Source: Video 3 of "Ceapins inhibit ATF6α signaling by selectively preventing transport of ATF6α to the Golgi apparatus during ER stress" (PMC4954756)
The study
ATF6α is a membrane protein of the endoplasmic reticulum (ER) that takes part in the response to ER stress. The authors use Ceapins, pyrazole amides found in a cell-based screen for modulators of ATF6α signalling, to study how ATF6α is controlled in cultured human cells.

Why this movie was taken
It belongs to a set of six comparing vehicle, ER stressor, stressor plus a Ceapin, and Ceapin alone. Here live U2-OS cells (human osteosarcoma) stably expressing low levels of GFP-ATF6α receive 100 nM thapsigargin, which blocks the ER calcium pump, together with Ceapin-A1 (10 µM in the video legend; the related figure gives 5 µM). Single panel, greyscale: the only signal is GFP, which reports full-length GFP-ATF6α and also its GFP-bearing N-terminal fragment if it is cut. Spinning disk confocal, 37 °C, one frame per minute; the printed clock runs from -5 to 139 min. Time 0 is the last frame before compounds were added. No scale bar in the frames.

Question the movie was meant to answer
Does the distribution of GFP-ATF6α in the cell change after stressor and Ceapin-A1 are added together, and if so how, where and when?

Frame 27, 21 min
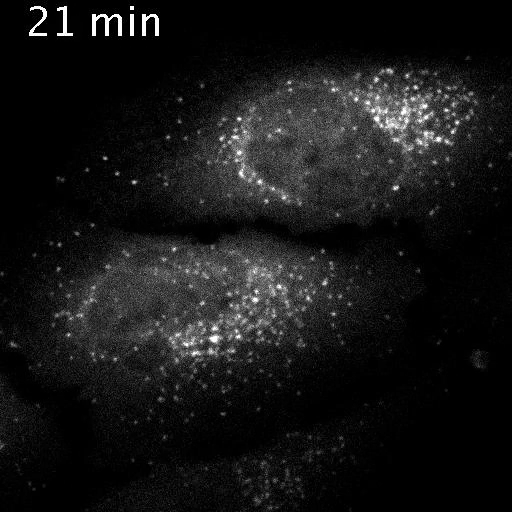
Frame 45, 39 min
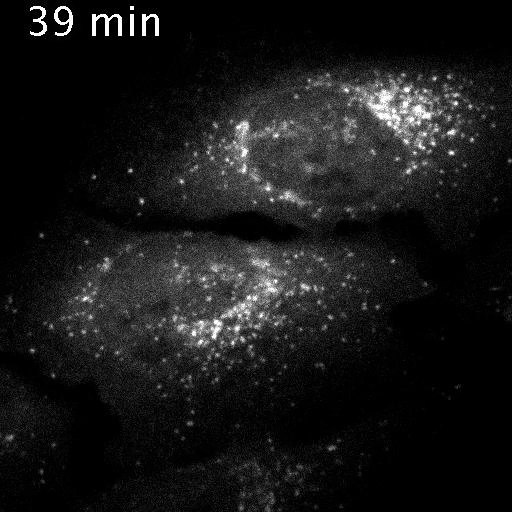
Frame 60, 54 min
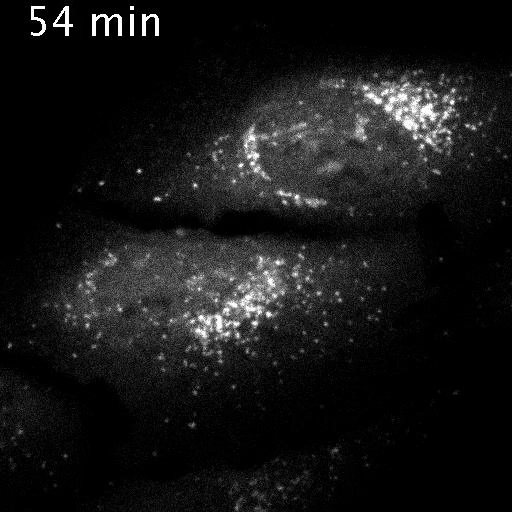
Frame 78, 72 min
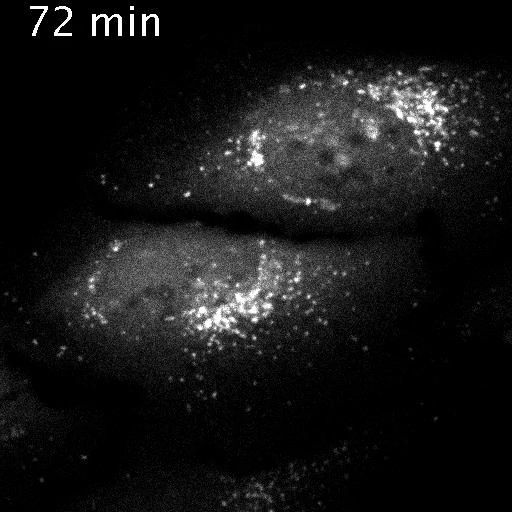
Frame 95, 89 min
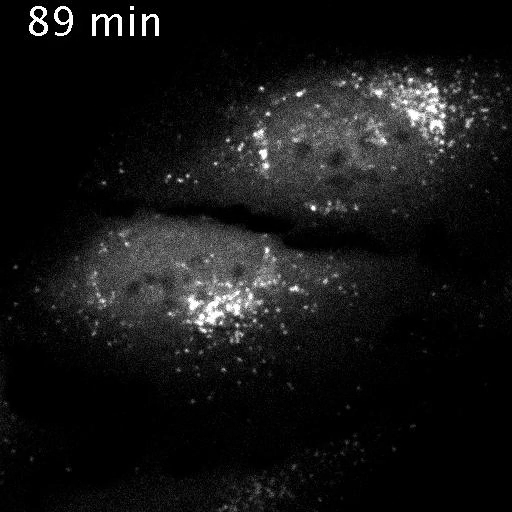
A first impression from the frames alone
Captured GFP-ATF6α takes a second, later form: smooth plaques on the nuclear envelope, distinct from round cytoplasmic foci. Seen: round foci form at 4-6 min. About 25 min later, elongated, hazy, nearly continuous patches appear on the envelope and over the upper nucleus, including a streak running inward from the left rim at 36-56 min. A smaller streak appears on the lower nucleus from about 44 min. Knowledge: later work places Ceapin-induced ATF6α at contacts with peroxisomal ABCD3, and such contacts should look punctate. Inference: the plaques could be ATF6α zippering along extended membrane contacts, ER sheets or folds stuck to the envelope, self-assembly in the outer nuclear membrane, or rows of foci seen face-on. The notes treat them as envelope segments and folds but do not explain why their texture and timing differ from the foci.

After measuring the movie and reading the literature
Some trapped ATF6α gathers into patches beside nuclei
In 2 of 6 Ceapin-treated cells examined closely, in two movies, small dots of trapped ATF6α were joined later by longer patches at or over the edge of the nucleus, which mostly built up from dots; whether the dots fuse or only crowd together is untested.

The deciding tests cannot be run on this movie: it has one GFP channel and one plane, so neither the membrane under the patches nor fusion of foci can be shown. The automated comparison across movies also failed, because Golgi and juxtanuclear clusters merged into long objects. What follows is narrower than the first reader's claim.

Ceapins gather the stress sensor ATF6α, normally spread through the ER and nuclear envelope, into foci within minutes. Elongated patches follow in 2 of 6 cells examined enlarged: the upper cell here and one cell in the Ceapin-A7-alone movie. The lower cell here has only a small clump, the A7 neighbour short bars, the A7-plus-stressor cell short bars, and the A1-alone cell nothing I could make out. Thapsigargin alone gave no bright rim plaques by eye. The patches therefore occurred once without stressor and are not general.

In the upper cell, rim and over-nucleus patches brighten between about frames 35 and 63, the comma from 28 to 94 grey levels and the central patch from 3 to 42, against a flat nucleoplasm region. The share of signal area in long objects near the nucleus goes 0.40, 0.75, 0.45, with cytoplasm at 0.29-0.45. Median object shape hardly changes, and the right rim also brightens for a time without making a plaque.

Two distinct forms are not established. Rim plaques begin as rows of foci, and the comma gathers from small clusters. Comma and central patch are more even than simulated rows of typical foci, the left rim only at frames 39-43, the lower-left not at all; dim or blurred foci were not simulated. Patch persistence exceeds that of free foci, but nucleoplasm and the juxtanuclear cluster score nearly as high.

I judge it about 75% likely that foci gather at the nuclear edge, by crowding or fusion. A separate assembly stays possible at about 10%.

The nearest paper opened, Torres 2019, explains the foci as ATF6α tethered to peroxisomal ABCD3; whether peroxisomes underlie the patches is inference. The source paper prints the rim arc in Figure 1K at 30 min without remark. Fixed cells in Figure 3 show granular clusters beside the nucleus. What is left as new is a description, not a mechanism. A z-stack with lamin and ABCD3 would decide it.

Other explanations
(a) Distinct second assembly (contacts zippering along the envelope, or self-assembly in it): about 10%. For: evenness of comma and central patch; one recurrence. Against: foci precede most patches; left rim from fr 45 and lower-left fit rows of foci; persistence not special.
(b) ER sheets or envelope folds carrying more membrane: about 8%. For: lines across nuclei in thapsigargin alone. Against: no bright fold at the future comma and central sites in frames 3-7, severalfold local growth. No ER marker in the movie.
(c) Focus change, blur or display as the whole cause: about 7%. For: one plane, air objective, haze, late fading of the rim, growing saturation. Against: local growth with a flat nucleoplasm ROI and unsaturated comma/central ridges.
Within the best explanation, crowding below resolution and true fusion cannot be separated: the simulation omits dim and out-of-focus foci.

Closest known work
PMC6588346 (Torres 2019, opened in passages; nearest mechanism): Ceapin foci are ATF6α tethered to peroxisomal ABCD3. Same drug class and foci; the passages found do not mention elongated envelope patches.
PMC4954756 (source, opened): same cells, drug and field; foci described, rim arc printed in Fig 1K without comment.
PMC4954757 (companion, opened in passages): foci mentioned; envelope only in segmentation.
PMC5294785, PMC8759595 (abstracts only): natural ACBD5-VAPB peroxisome-ER tether.
Left as new: only the description that, in 2 of 6 cells, foci signal later becomes elongated and concentrated at the nuclear edge.

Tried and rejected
Needed and not possible here: z-stack, lamin/ER/ABCD3 markers, FRAP, vehicle movie (no openings left). Failed: cross-movie count of long objects. Not decisive: persistence correlation; evenness simulation, positive for comma and central, brief for left rim, negative for lower-left. Rejected: saturation as sole cause; duplicated frames; a distinct lower-cell plaque; a sharp 25-minute delay. Washout cannot test plaques, as it comes at 17 min.

